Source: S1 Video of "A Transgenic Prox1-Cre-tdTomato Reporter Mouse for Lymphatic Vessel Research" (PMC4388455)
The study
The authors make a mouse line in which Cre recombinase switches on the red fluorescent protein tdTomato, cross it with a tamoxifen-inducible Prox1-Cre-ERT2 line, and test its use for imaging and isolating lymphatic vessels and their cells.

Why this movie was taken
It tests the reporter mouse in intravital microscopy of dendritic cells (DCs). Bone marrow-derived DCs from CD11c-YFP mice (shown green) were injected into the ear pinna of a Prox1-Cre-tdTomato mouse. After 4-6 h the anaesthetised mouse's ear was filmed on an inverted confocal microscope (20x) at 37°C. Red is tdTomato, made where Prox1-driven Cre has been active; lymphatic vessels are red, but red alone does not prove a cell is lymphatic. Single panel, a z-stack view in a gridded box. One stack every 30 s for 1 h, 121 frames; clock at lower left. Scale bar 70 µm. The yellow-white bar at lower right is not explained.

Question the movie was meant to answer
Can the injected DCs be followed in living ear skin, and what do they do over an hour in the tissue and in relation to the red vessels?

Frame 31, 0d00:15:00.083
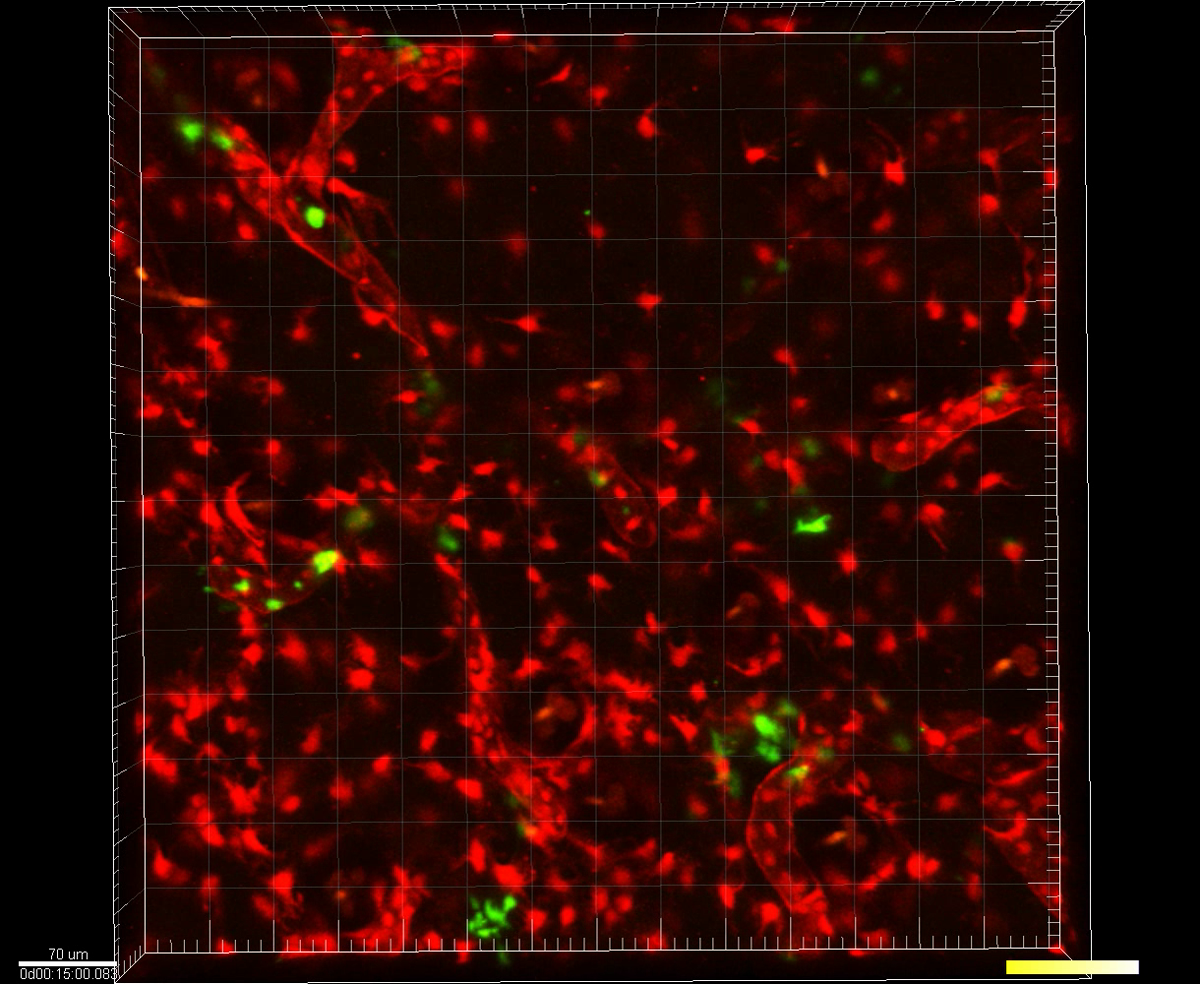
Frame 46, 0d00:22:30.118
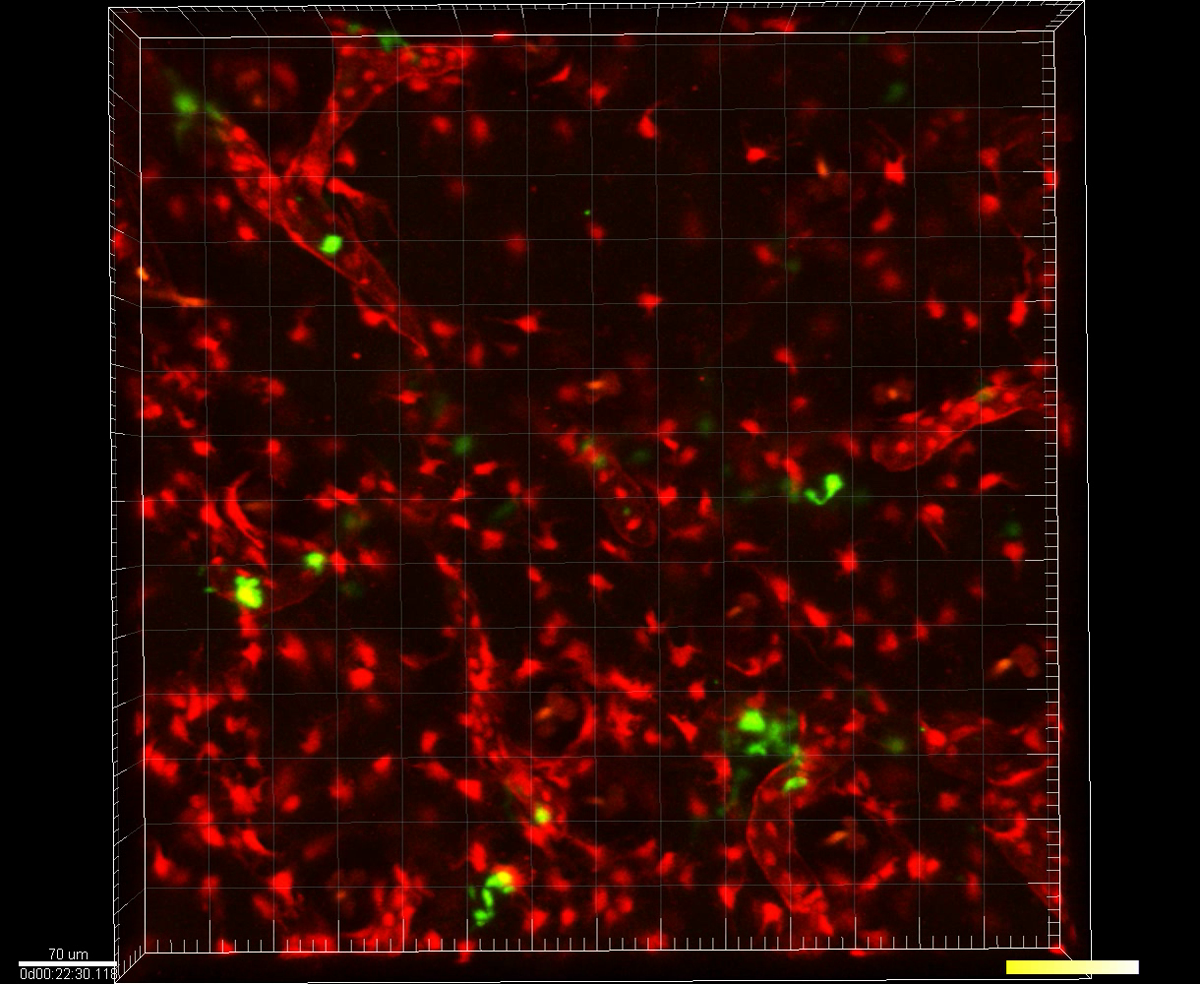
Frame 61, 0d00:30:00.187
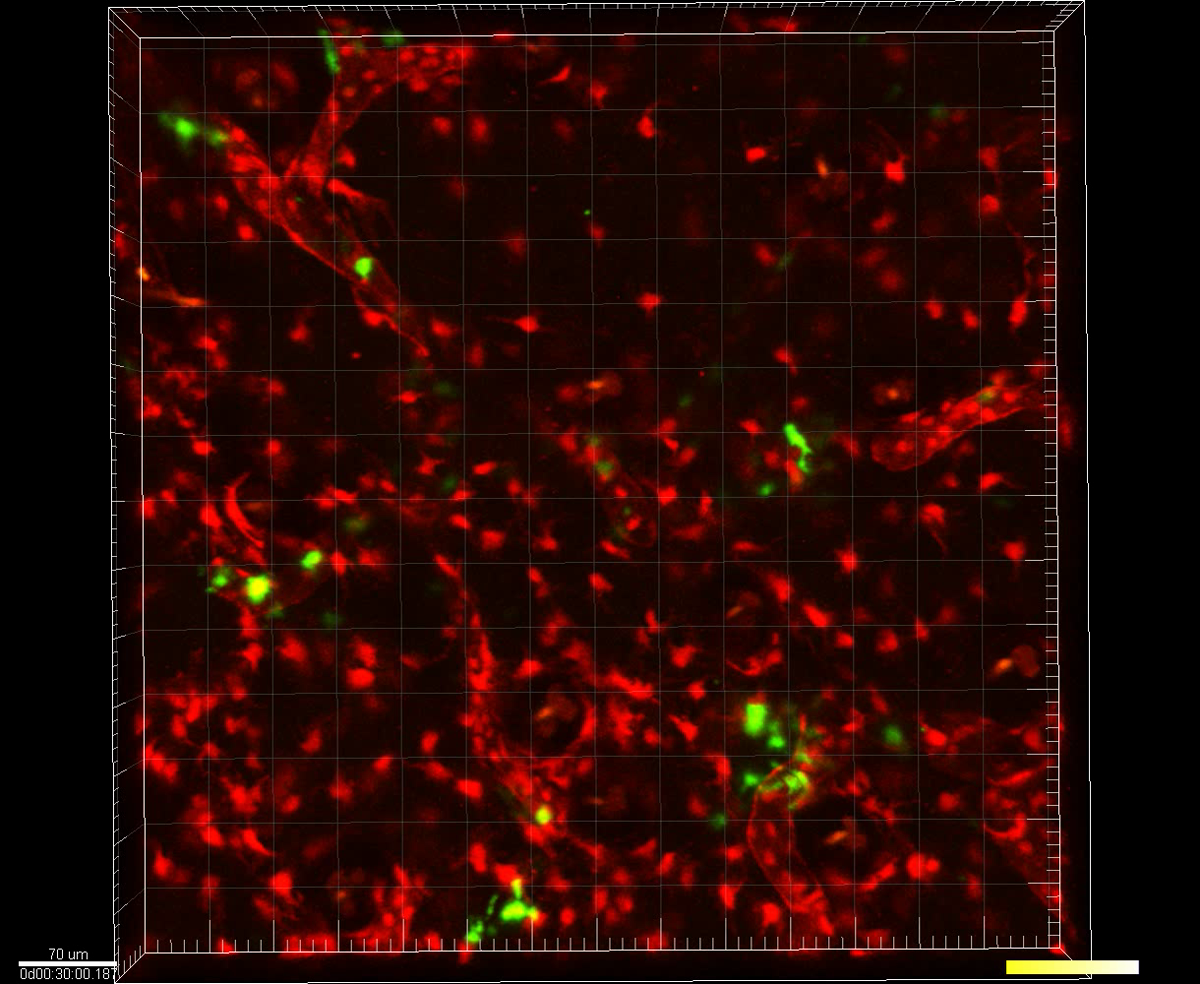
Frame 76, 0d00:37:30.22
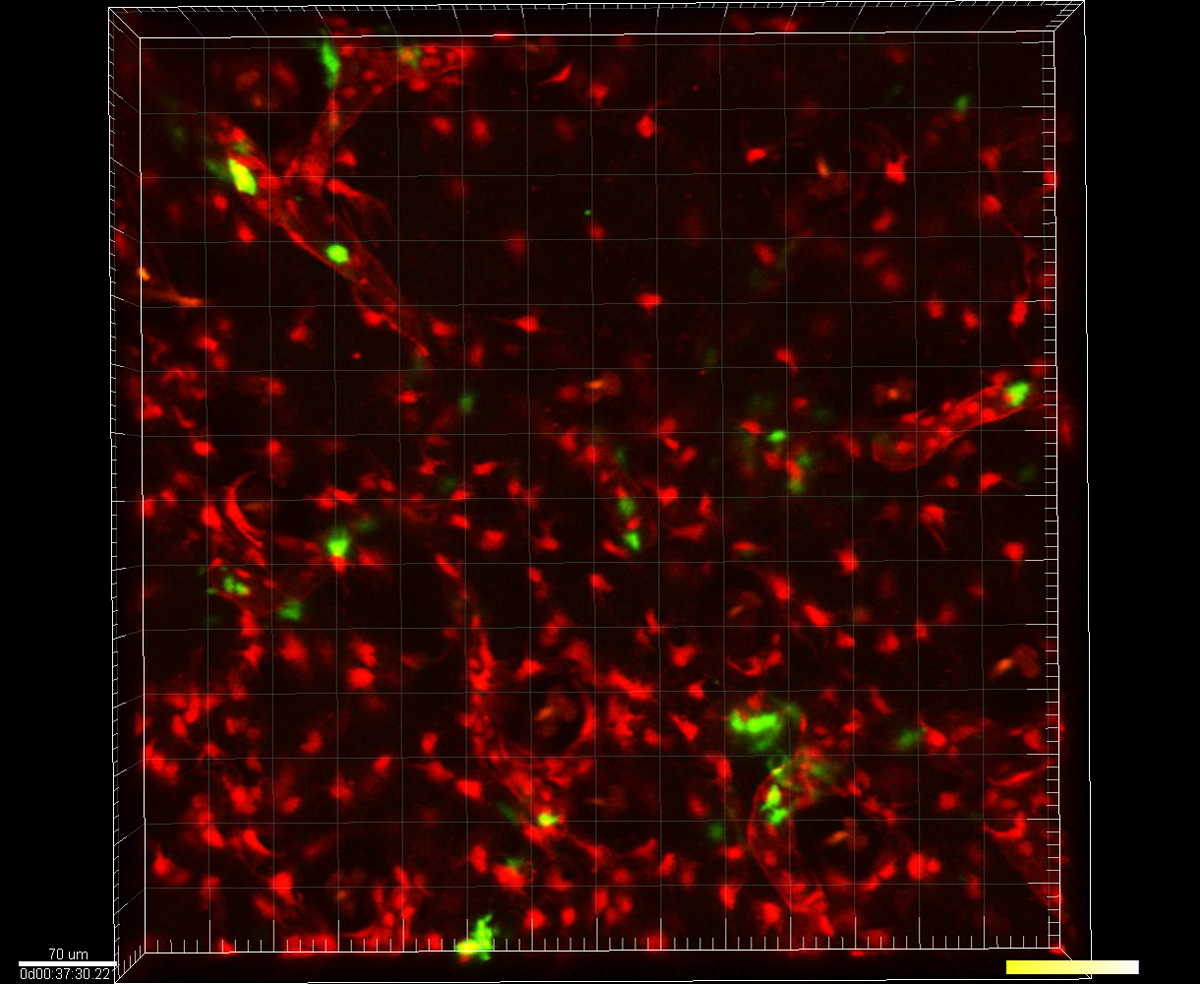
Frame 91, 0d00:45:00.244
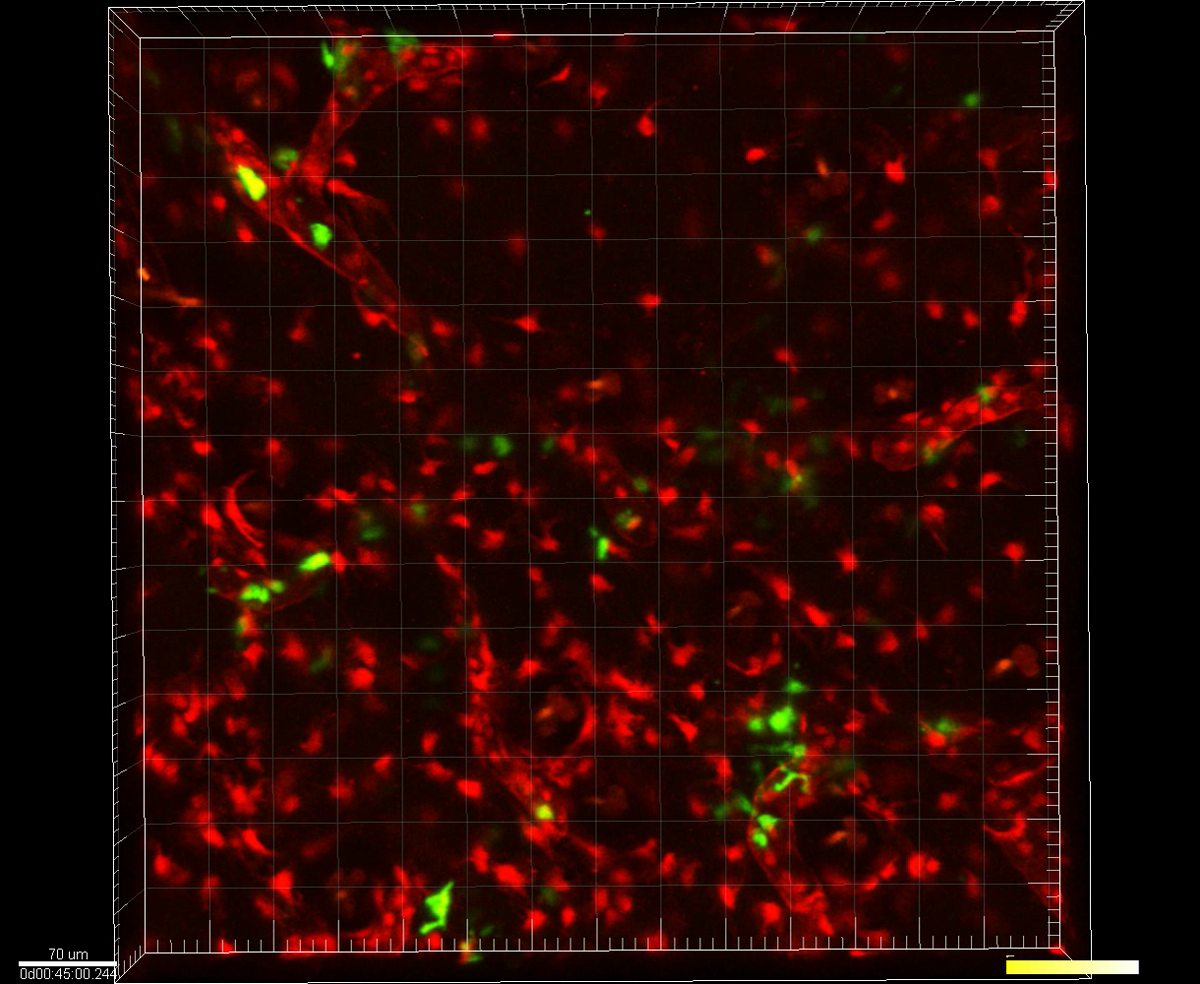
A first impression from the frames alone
Very slow DC entry at a vessel end, followed by shuttling near the tip rather than drainage. From above, one DC becomes compact at the tip and holds almost the same place from about frame 42 to frame 90, while other DCs cover tens of µm in a few minutes. From the notes on S2 Video, it is lodged from about 21:00 and enclosed by 43:30. It then moves up and back near the tip (frames 91-121). The long hold in one projected position could be slow squeezing of the body and nucleus through a narrow gap, or waiting for endothelial junctions to open. Entry near a blind tip followed by tip patrolling raises the guess that the tip has weak flow and few directional cues.

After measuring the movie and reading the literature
Immune cell enters lymphatic tip, pauses, then roams
In one filmed case, an injected dendritic cell moved into the end of a skin lymphatic vessel over roughly 6-8 minutes, stayed almost still at that spot for about 16 minutes, and then crawled back and forth near the tip until the film ended.

What could not be tested comes first: there is no junction, nuclear or flow label and no raw stack, so how the cell crosses and why it pauses or turns back are inference. Everything below rests on one cell in one film.

A YFP dendritic cell approaches the lower-left flank of a rounded lymphatic end in living mouse ear, touches the red wall around frames 26-33 and rounds up by frame 40. The tissue does not drift and the track leaves no gap for a second cell.

The hold is shorter than first reported. The cell stays within a 3 µm radius for 16.5 minutes, from frame 41 to about 74; by frames 82-90 it is already moving toward the tip. It is the longest such pause among the moving tracks, but another cell, at the edge of a second red structure, held for 13.5 minutes.

S2 Video is the same event in section. With the crosshair removed, the cell shifts about 6 µm in depth and 8 µm sideways between frames 32-34 and 44-46; its centre then stays at one depth until frame 73. Its wall-side edge is steadier than its lumen-side edge during the hold, and not afterwards. Against a simple arrest, the trailing edge creeps inward by about 0.7 µm over the hold (p = 0.004), and the cell drops 1-2 µm further at release. I favour most of the entry first, then arrest at the entry spot (0.6), but slow passage of a remaining tail or nucleus is a serious rival (0.35).

After release the cell crawls at 10-12 µm/min and reverses six times over 34 µm. The swings look regular, but a random walker in such a box matches that in 23-62% of simulations. Upper-vessel cells also reverse, so nothing special to the tip, and nothing about flow, is shown.

The authors show this very cell in Fig 6C at 17, 19, 26 and 36 minutes and describe it squeezing through cell-cell openings. They do not time the pause or describe the shuttling. Fig 5 shows no dendritic cells.

The behaviour is known: about three quarters of dendritic cells in ear lymphatics alternate arrest and patrolling, low capillary flow does not carry them off, and cells pause 3-15 minutes at crossing sites in culture. What is left is a timed example of one entry, with the pause falling after most of the inward move.

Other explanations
1. Slow passage of a nucleus or tail through a narrow gap for the whole hold (first reader). For: trailing edge creep (0.05 µm/min, p = 0.004), further 1-2 µm step at release, steadier wall-side edge (also fits adhesion). Against: centroid depth flat for 13 min (p = 0.75), about 6 µm of the shift already done. Likelihood 0.35; the data do not separate it cleanly from the preferred reading.
2. Waiting wholly outside for junctions to open. Against: depth and sideways shift precede the hold. Below 0.05.
3. Two cells swapping. Against: continuous track. Below 0.03.
4. Weak flow and few cues at the tip cause patrolling. Untested: no flow or chemokine measure. Reversals also occur in upper-vessel DCs, so nothing tip-specific is shown.
5. Passive sloshing. Against: shape-changing motion, correlations 0.03-0.33 with three upper-vessel tracks. Below 0.05.
6. Drift, focus or display. Against: drift at most 0.4 px. Green is near saturation after frame 42, so brightness is a poor depth measure there.

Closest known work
Nearest: PMC6440485 (opened, passages): YFP+ DCs in mouse ear, 60 min films; about 75% of intralymphatic DCs alternate arrest and patrolling, about 15% patrol continuously, about 10% stay arrested. Same: arrest and patrol. Differs: not followed from entry, not at an identified tip. Left as new: only the timing of one entry, with the pause after most of the inward shift.
PMC8161367 (opened, review): entry by squeezing through flaps; leukocytes 'arrest or patrol for many hours'; low flow does not carry them; about 20% of DC movement is downstream. Explains no drainage in an hour.
PMC11294460 (opened, passages): DCs arrest 3-15 min at the site before crossing cultured LEC monolayers. Similar duration, but before crossing.
PMC12839967 (opened, passages): intravital DCs in or around ear lymphatics; no single-entry timing in passages read.
PMC8008951: search result only, not opened.

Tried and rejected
Regular rhythm at the tip: AR(1) p = 0.037 but matched by a confined walker in 23-62% of runs; rejected. Shared rhythm with upper-vessel DCs: correlations 0.03-0.33; rejected. Complete standstill in depth: rejected, since the trailing edge creeps (p = 0.004). Cell swap: rejected. Hand-seeded comparison tracks mostly failed, replaced by automatic tracking. First depth measures included the crosshair; repeated without it, same main result.

